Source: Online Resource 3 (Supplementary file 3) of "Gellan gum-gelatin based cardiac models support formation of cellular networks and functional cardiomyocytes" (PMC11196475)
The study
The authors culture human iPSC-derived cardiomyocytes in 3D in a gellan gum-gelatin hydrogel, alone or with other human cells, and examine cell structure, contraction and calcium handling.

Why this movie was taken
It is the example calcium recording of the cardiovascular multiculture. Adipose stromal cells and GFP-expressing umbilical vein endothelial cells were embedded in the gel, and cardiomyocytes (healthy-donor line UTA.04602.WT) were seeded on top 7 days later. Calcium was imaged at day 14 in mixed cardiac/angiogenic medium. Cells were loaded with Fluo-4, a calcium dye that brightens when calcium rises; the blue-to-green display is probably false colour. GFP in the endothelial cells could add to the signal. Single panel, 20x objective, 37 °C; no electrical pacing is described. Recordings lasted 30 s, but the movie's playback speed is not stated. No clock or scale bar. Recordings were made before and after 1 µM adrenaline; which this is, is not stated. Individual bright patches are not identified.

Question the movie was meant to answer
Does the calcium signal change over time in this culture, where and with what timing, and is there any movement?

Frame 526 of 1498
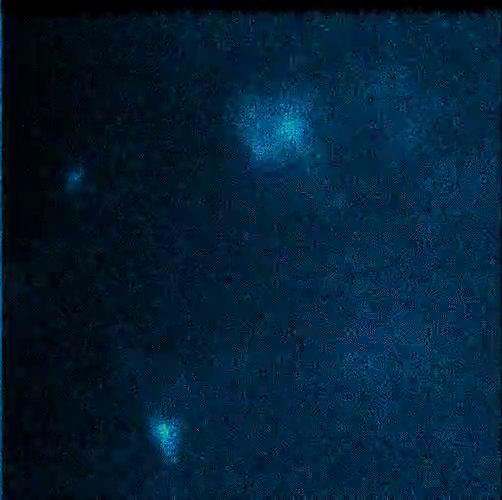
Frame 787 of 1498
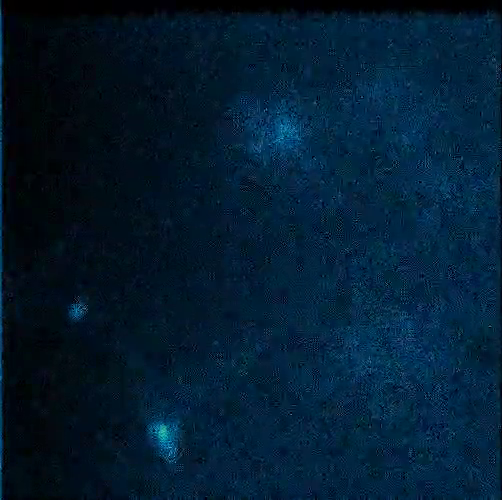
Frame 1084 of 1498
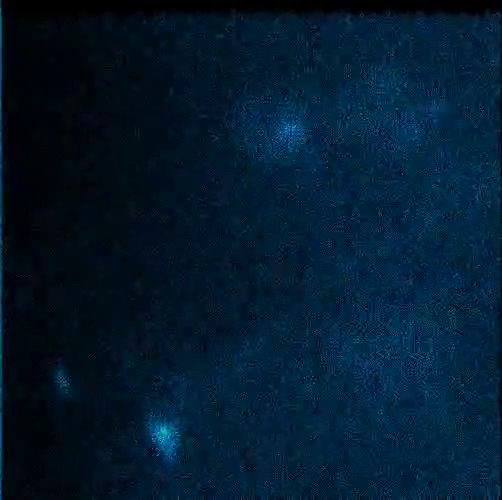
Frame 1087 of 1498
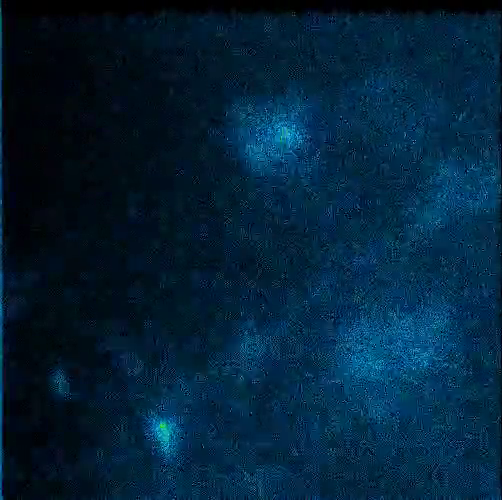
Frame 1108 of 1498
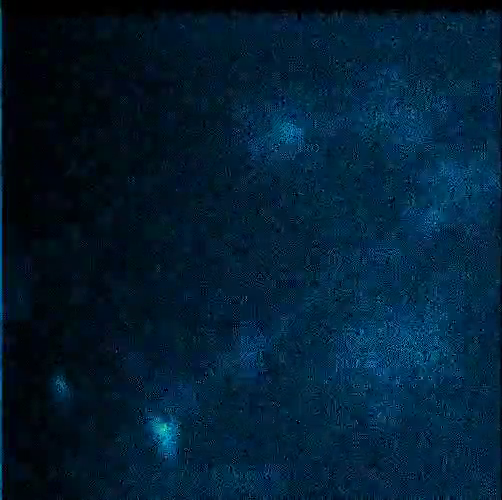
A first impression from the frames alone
A self-firing group is tugged on every neighbouring beat but is not entrained by the tug. Seen: the first site's core moves by nearly 2% of the field width when the broad area's calcium is high, including when its own is low (1267-1273, 1495-1498), and returns as the broad area clears. The phase slip nevertheless continues. Known: in other preparations, rhythmic deformation of the substrate can pace or synchronise cardiomyocytes. Inference: strain crosses the gel or linked cells, but is too weak, too fast or wrongly directed to capture the first site's pacemaker. The movie is thus a natural test of mechanical without electrical coupling, with the pull arriving at every phase of the receiver's cycle.

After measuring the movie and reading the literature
Heart cells tugged by neighbours keep own rhythm
In one gel culture recording, a small group of human heart muscle cells is displaced in step with the beats of a faster neighbouring network, yet across 60 of its own beat intervals no response to the neighbour's timing was detected.

Two tests the claim needs cannot be run here: whether the groups are electrically separate, and whether the link is mechanical (no voltage, blebbistatin, beads or probe). What follows concerns one pair of groups in one 30 s movie.

The carriage is seen. While the first site's own calcium is low, the whole cluster sits about 8 px lower and 5 px further left when the neighbouring network is in calcium transient (27 against 63 frames), nearly 2% of the field. Neighbour phase explains 74% of the vertical variance, own phase 8%; its own beat, with the neighbour quiet, shifts the core 1 px. The size holds in all three thirds of the movie. I used averages and did not count single beats. Own phase does add something (joint R2 0.84; a 2.5 px offset early in its own cycle).

It is not whole-image shake: the compact cell moves 2-3 px up as the core moves down, and the speck moves left. The compact cell is thus carried too, and need not be the anchor; the source may be out of plane.

The rhythms slip: 23.46 frames (n=60) against 22.20 (n=64), 3.4 cycles. Interval against neighbour phase, the test the first reader proposed, is flat: 0.04-0.08 frames, p about 0.9, bound about 0.4. Simulations detect 65% of responses of 0.4 frames, 89% of 0.5, 98% of 0.6; capture is approached at 1.3-1.6. Non-entrainment is seen and a large beat-to-beat influence is unlikely. Against this, intervals flattened during one in-step passage (frames 600-780), though not the next two. Why capture fails is untested: the motion is mostly translation with perhaps 5% compression, and conditioning over minutes cannot be judged. 'Mechanical without electrical coupling' remains inference.

None of 4 other movies repeats it. In the monoculture, clusters also beat at different rates, but the left one is not displaced by the central one; the 2D control has one rhythm; two are brightfield.

The source paper says cardiomyocytes pull the gel in a synchronized manner, citing another movie; Fig. 6 gives per-cell rates only. Nearest known: mechanically linked iPSC spheroids that did synchronize (PMC8313529). Theory already predicts an uncaptured regime, and patches on hearts keep their own rate. What is new is one measured case.

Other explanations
1. Display, compression or glare artefact: about 4%. Against: registration r 0.96-0.98 of the whole cluster, opposite y motion in the compact cell, shift away from B in x.
2. Stage shake or focus change: about 5%. Against: core and compact cell converge. Out-of-plane tilt could still give part of the motion or apparent strain; brightening of strand near the compact cell could bias its apparent motion.
3. P does respond, below about 0.5 frames per cycle or over minutes: about 20%; compatible with the passive carriage.
4. B slows P over the long term: about 5%. Both slow together, so a common cause is simpler.
5. The exact source of pull is not the visible broad area but unlabelled or out-of-plane tissue on B's rhythm: about 50%, independent of the above. Core and compact cell converge with a leftward component, not toward B's centre.

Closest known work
Nearest: PMC8313529 (passages opened). Pairs of hiPSC-CM/fibroblast spheroids beat independently at 0.86 and 1.54 Hz, then synchronized once a plate linked them mechanically. Same: two human iPSC-CM groups with different rates and a mechanical link. Differs: there the link captured; here, with a 5% gap, it does not. Left as new: one instance of B-locked displacement with a measured flat phase response in a multicellular gel.
- PMC5797104 (passages opened): theory of probe-driven cardiomyocytes; below threshold the cell keeps its own frequency, so the uncaptured regime is already predicted. Single cells, artificial probe.
- PMC9541716 (passages opened): stretch raises beat rate of murine cultures; summarizes Nitsan 2016 and Viner 2019 (not opened) on pacing through the substrate.
- PMC4498815 (passages opened): epicardial hESC-CM patches keep their own rate on rat hearts (6 of 6 uncoupled); no phase analysis in the passages read.
- PMC9970973 (passages opened): hiPSC-CM and adult CM coupled or uncoupled; blebbistatin does not change coupling.
- PMC12477673, PMC7523067, PMC3123623, PMC8178324: search abstracts only.

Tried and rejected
Half-rise timing suggested shorter P intervals near an in-step passage (frames 600-720); with template-refined timing and detrending no phase dependence remained. Without any trend the fit is amplitude 0.21 frames, R2 0.02. The first sensitivity simulation crashed and was rerun; its noise (0.45 and 0.42 frames) was chosen to match the observed 0.75-frame residual, and it tested one sinusoidal shape only. Upper-right patch timing in file 4 was too noisy. In file 4 the right spot's x shifted 0.5 px with the central rhythm (R2 0.15), too small to use. Per-beat counting of the tug was not done.

